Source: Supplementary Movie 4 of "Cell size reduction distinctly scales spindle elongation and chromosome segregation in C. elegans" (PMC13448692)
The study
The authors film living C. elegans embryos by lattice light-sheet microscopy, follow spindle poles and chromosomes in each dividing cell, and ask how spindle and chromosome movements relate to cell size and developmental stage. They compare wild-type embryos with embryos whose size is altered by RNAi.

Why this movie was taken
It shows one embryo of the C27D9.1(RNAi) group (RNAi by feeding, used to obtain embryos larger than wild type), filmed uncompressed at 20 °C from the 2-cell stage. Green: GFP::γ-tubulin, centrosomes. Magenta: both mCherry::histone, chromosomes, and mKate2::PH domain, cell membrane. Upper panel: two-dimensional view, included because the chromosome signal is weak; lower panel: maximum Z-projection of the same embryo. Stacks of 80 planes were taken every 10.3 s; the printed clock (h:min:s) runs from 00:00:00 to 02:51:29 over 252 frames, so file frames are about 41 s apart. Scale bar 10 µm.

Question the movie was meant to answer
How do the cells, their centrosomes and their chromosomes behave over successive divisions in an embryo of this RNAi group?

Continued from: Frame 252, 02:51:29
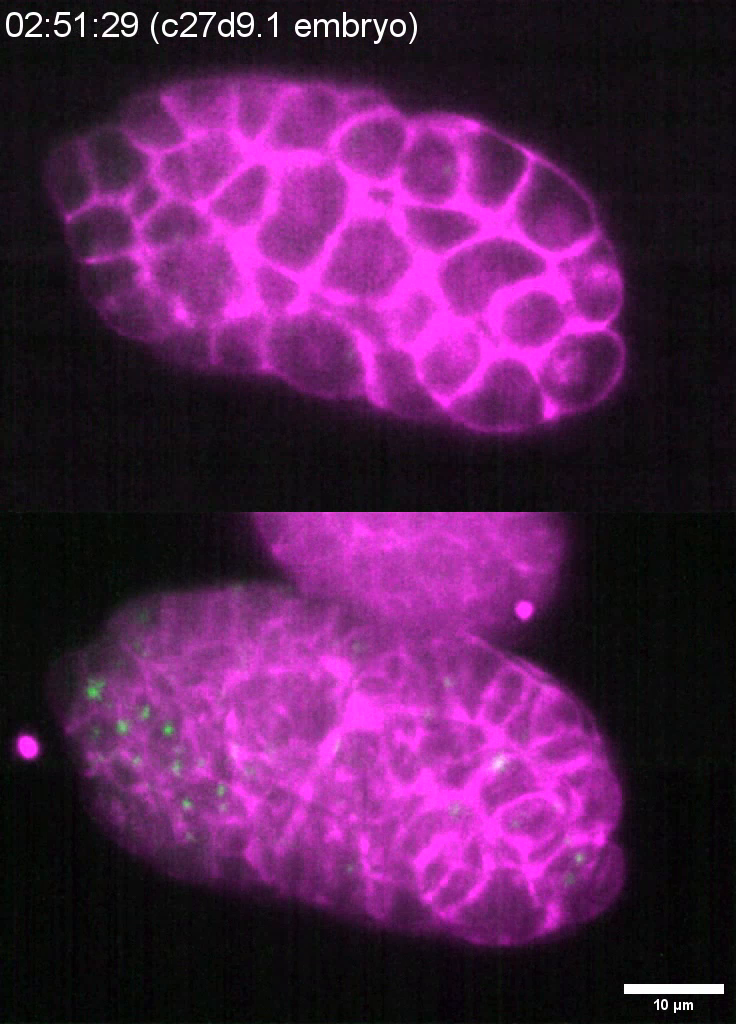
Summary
Centrosomes, chromosomes and cortex act together in each division. γ-Tubulin accumulates at paired centrosomes, chromosomes align between them and split as the spindle lengthens, and a furrow separates the daughters while γ-tubulin fades. Each lineage runs this cycle on its own clock. AB divides by about 4 min and P1 by about 8 min. AB's daughters divide around 21 min, EMS around 25 min, and P2, unequally, around 30 min. AB cells follow near 38 min, then MS, E and C at 47-57 min, and P3, unequally, near 1:02. Later AB γ-tubulin waves centre near 0:58, 1:28, 2:01 and 2:39, so intervals lengthen from about 17 to 38 min. Ea and Ep wait about 40 min after E divided and enter mitosis as they leave the ventral surface around 1:30, probably gastrulation. By 2:51:29 many small surface cells surround larger deep ones. Cell identities are inferred from position and timing.

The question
The movie answers this partly. Cells become smaller through staggered, lineage-specific divisions (00:00:00, 00:25:14, 00:45:50, 01:31:50, 02:51:29). Late projected pole separation tends to decline with them: about 20 µm in AB, then 16, 13 and 11 in successive anterior AB cells; about 22 in P1 and still 20-22 in EMS; 15 in P2, 14-15 in MS, E and C, 13 in P3 and 12 in a C daughter (01:24:58). Chromosome plates and splitting are clear mainly in P lineage, E and C cells. Depth tilt, faint histone and 41 s sampling limit rates, and identity becomes uncertain in later rounds. The study's wild-type movie shows an embryo about 44 µm long against 56 µm here, with late poles about 17 µm apart in P1, 20 in EMS and 14 in P2. That fits longer spindles in the larger embryo, but one projected embryo of each kind cannot show what C27D9.1(RNAi) changes.

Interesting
First, poles draw together before anaphase. P3's go from about 9.5 to 5 µm, then rebound to 13; EMS, MS, E, C, AB-derived and deep cells do likewise, and wild-type EMS goes from about 10.5 to 8 µm before elongating, so this is not peculiar to the RNAi. It could reflect a force balance shifting inward after nuclear envelope breakdown. I am fairly confident, because it recurs in differently oriented cells. Three-dimensional pole tracking with a nuclear envelope marker, plus kinetochore or dynein depletion, would test it.

Second, the pole nearer the future germline cell fades first in P2 and P3, and in wild-type P2 too. Daughters may disperse pericentriolar material at different rates. P2's twofold or greater difference before anaphase is absent in the wild-type movie, so depth or this embryo may explain it. Confidence is moderate for the fading and low for unequal inheritance. Depth-corrected γ-tubulin measurements, with PAR polarity disrupted, would test it.

Third, mitotic cells bulge into resting neighbours and reverse shared interfaces: ABp into P2, then P2 into E. Staggered cycles may thus help shape contacts used for signalling. The bulging is clear; the tension cause and signalling role are guesses. Laser cutting of cortices and delaying one cell's mitosis would test them.

